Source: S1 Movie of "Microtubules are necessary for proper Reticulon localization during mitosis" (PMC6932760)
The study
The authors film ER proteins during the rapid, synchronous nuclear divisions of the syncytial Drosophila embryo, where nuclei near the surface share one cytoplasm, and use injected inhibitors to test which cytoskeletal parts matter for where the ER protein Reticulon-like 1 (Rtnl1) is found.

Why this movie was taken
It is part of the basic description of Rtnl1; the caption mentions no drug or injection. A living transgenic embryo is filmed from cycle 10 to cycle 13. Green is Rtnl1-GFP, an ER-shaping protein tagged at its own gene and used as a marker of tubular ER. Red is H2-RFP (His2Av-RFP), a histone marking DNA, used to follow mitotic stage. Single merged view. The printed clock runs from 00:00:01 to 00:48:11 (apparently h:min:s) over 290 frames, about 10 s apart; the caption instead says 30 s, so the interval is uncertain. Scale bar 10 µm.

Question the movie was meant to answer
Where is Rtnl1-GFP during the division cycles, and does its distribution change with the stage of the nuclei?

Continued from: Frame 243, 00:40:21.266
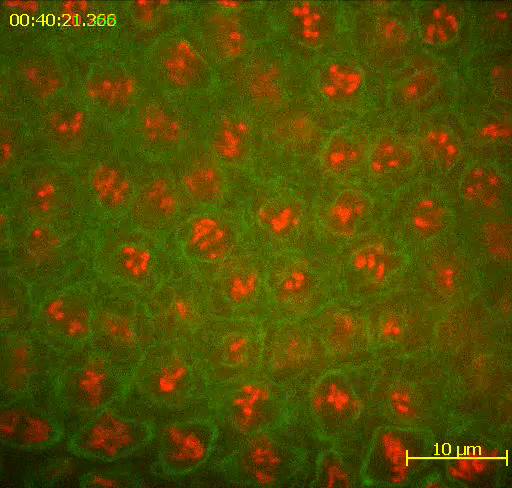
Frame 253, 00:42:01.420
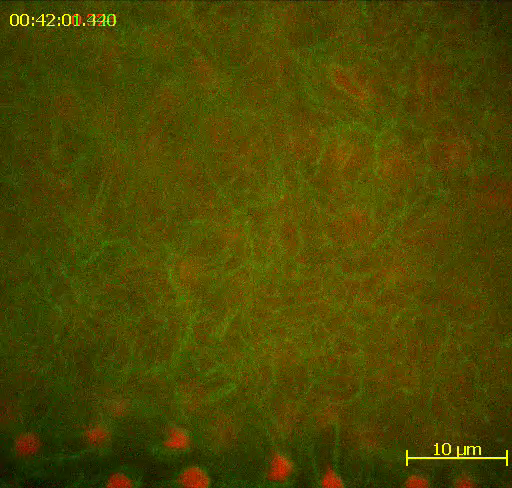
The edge spindles have completed chromosome separation and are in late anaphase or telophase, while the central spindles have again left the focal plane. At the edge, His2Av-RFP forms axial streaks at 40:41-40:51, probably arms trailing their kinetochores. The next spindle inward still holds a central cluster at 40:51, but by 41:11 has two masses about 4 µm apart, inside an Rtnl1 shell whose flanks persist. This abrupt split is again expected from cohesin cleavage. By 42:01 most visible edge sets are compact masses about 2-3 µm across; some have thin Rtnl1 crescents, possibly polar ER or new envelope, while their sisters are probably out of plane.

Several central nuclei tighten scattered chromosomes into short bands by 41:11, so congression was real there. Around 41:30-41:50 a few of them become narrow, elongated Rtnl1 outlines around faint, spread chromatin, as the spindles of the second mitosis did when they entered anaphase. These are probably the same event about half a minute to a minute after the edge, but chromatin and rims fade before any clear split. Edge masses also drift about 2 µm outward after 41:41, supporting cortical movement. The remaining Rtnl1 strands are probably the flanks of such shells and do not show dispersal.

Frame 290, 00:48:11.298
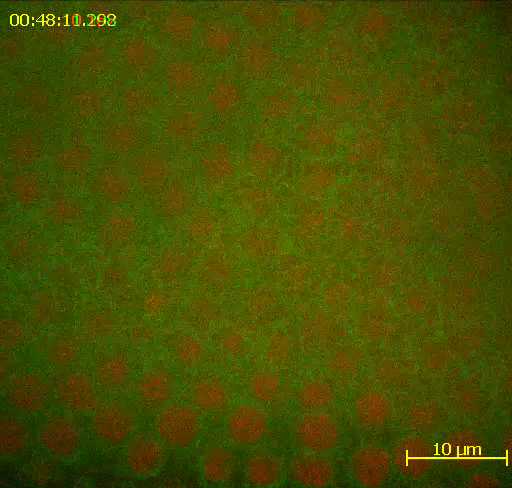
The embryo has left its fourth filmed mitosis and entered interphase, probably of cycle 14, with Rtnl1 dispersed from the spindle poles again. Edge chromatin rounds up by 43:01-44:01 and loses its compact brightness. It then fills smooth discs that grow from roughly 3 to 3.5 µm by about 45:01, as expected from decondensation and renewed nuclear import, and change little after that.

Edge nuclei show no Rtnl1 caps by about 45:01, and the short strands across the centre give way to a fine, even network. Central nuclei reappear from about 46:11, faint and more crowded than in the last interphase; their smaller profiles are probably cut off-centre, and their caps' dispersal was hidden.

Across four mitoses, Rtnl1 gathers at nuclear rims and poles on mitotic entry, persists there into anaphase and disperses on exit, although in the fourth this is clear only at the edge. That fits Cdk1-linked control, but the movie does not test the mechanism. Cellularisation normally follows in cycle 14, but is not resolved here.

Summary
In the syncytial embryo, nuclei share one cytoplasm, but each organises the ER around itself. The movie follows four mitoses, probably cycles 10-13, starting near the end of prophase at 00:00 and ending in interphase, probably of cycle 14, at 48:11. In interphase, Rtnl1 is a fine network through the cytoplasm. On mitotic entry, near 09:00, 20:11 and 37:00, chromatin condenses and Rtnl1 gathers at nuclear rims and poles. In the second mitosis the rim brightens while the network dims, favouring recruitment of existing tubules; the other entries show this trade less clearly. Astral microtubules are probably needed: in the companion colchicine embryo Rtnl1 keeps its rims but forms no paired caps, only scattered patches. Caps still form with the dynein inhibitor ciliobrevin D. Rtnl1 shells then become spindle-shaped and stretch through anaphase (about 02:00, 12:00, 23:30 and 40:00). As chromatin decondenses, the caps disperse, by about 04:50, 14:10, 27:01 and 45:01 where nuclei or patches stay visible. Entries fall roughly 9, 11 and 17 minutes apart, matching the lengthening known for these cycles (PMC3616919) and supporting the printed 10 s interval over the caption's 30 s. Cdk1 probably drives the cycle, and in other work losing all three mitotic cyclins blocks ER reorganisation (PMC4331435), but neither Cdk1 nor microtubules are labelled here.

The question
Rtnl1-GFP changes location with nuclear stage. It is dispersed in interphase (29:41, 48:11), collects beside the envelope around the end of prophase (00:00, 21:21), and is concentrated at spindle poles, with a thinner rim along the flanks, in prometaphase and metaphase (10:01). It stays there into anaphase (03:01, 12:31) and disperses on exit (08:31, 17:41). Edge nuclei gain caps before less advanced central ones (21:21). The movie answers both halves clearly for the first two mitoses. In the central field, the brightest Rtnl1 rises above the cytoplasm about threefold over its interphase level in the second mitosis, twofold in the third and hardly at all in the fourth. Depth of section, fading signal or smaller ER territories could all contribute, and central spindles leave focus around anaphase, so the last two answers are partial. The movie does not show whether Rtnl1 differs from ER in general; in other work the lumenal marker Pdi-GFP also gathers at the poles (PMC4331435).

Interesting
1. Edge nuclei lead each later entry, by about 20-30 s in the second mitosis and up to a minute or more in the fourth, and Rtnl1 follows each nucleus's own stage. The second anaphase starts on both sides of the group, so the pattern is not simply edge-inward. The ER may respond to local Cdk1 activity. I am confident of the timing, less of the cause. A Cdk1 activity sensor imaged with Rtnl1 could test it, with Chk1 mutants to alter the waves.

2. Rtnl1-rich patches dent nuclei before chromosomes align (09:01, 20:11-20:41), and some dents last until chromosomes are banded (10:01), then become pointed tips. Astral microtubules may press on the envelope, which probably opens before the dents disappear; the growing spindle may then push the poles out. The shape change is clear, its mechanism a guess. In the colchicine embryo nuclei still crumple irregularly, so microtubules may not be the only force. Tubulin, centrosome and lamin markers would time these steps, and would show whether colchicine removes the paired dents specifically.

3. Central nuclei leave focus around each anaphase and return from the edges inward. The cortex or spindles may move in depth through actomyosin contraction or cytoplasmic flow; in other work nuclei are displaced behind each mitotic front (PMC3813724). A depth shift is likely, its cause uncertain. Fast z-stacks with a membrane marker, with and without Rho-kinase inhibition, would test it.

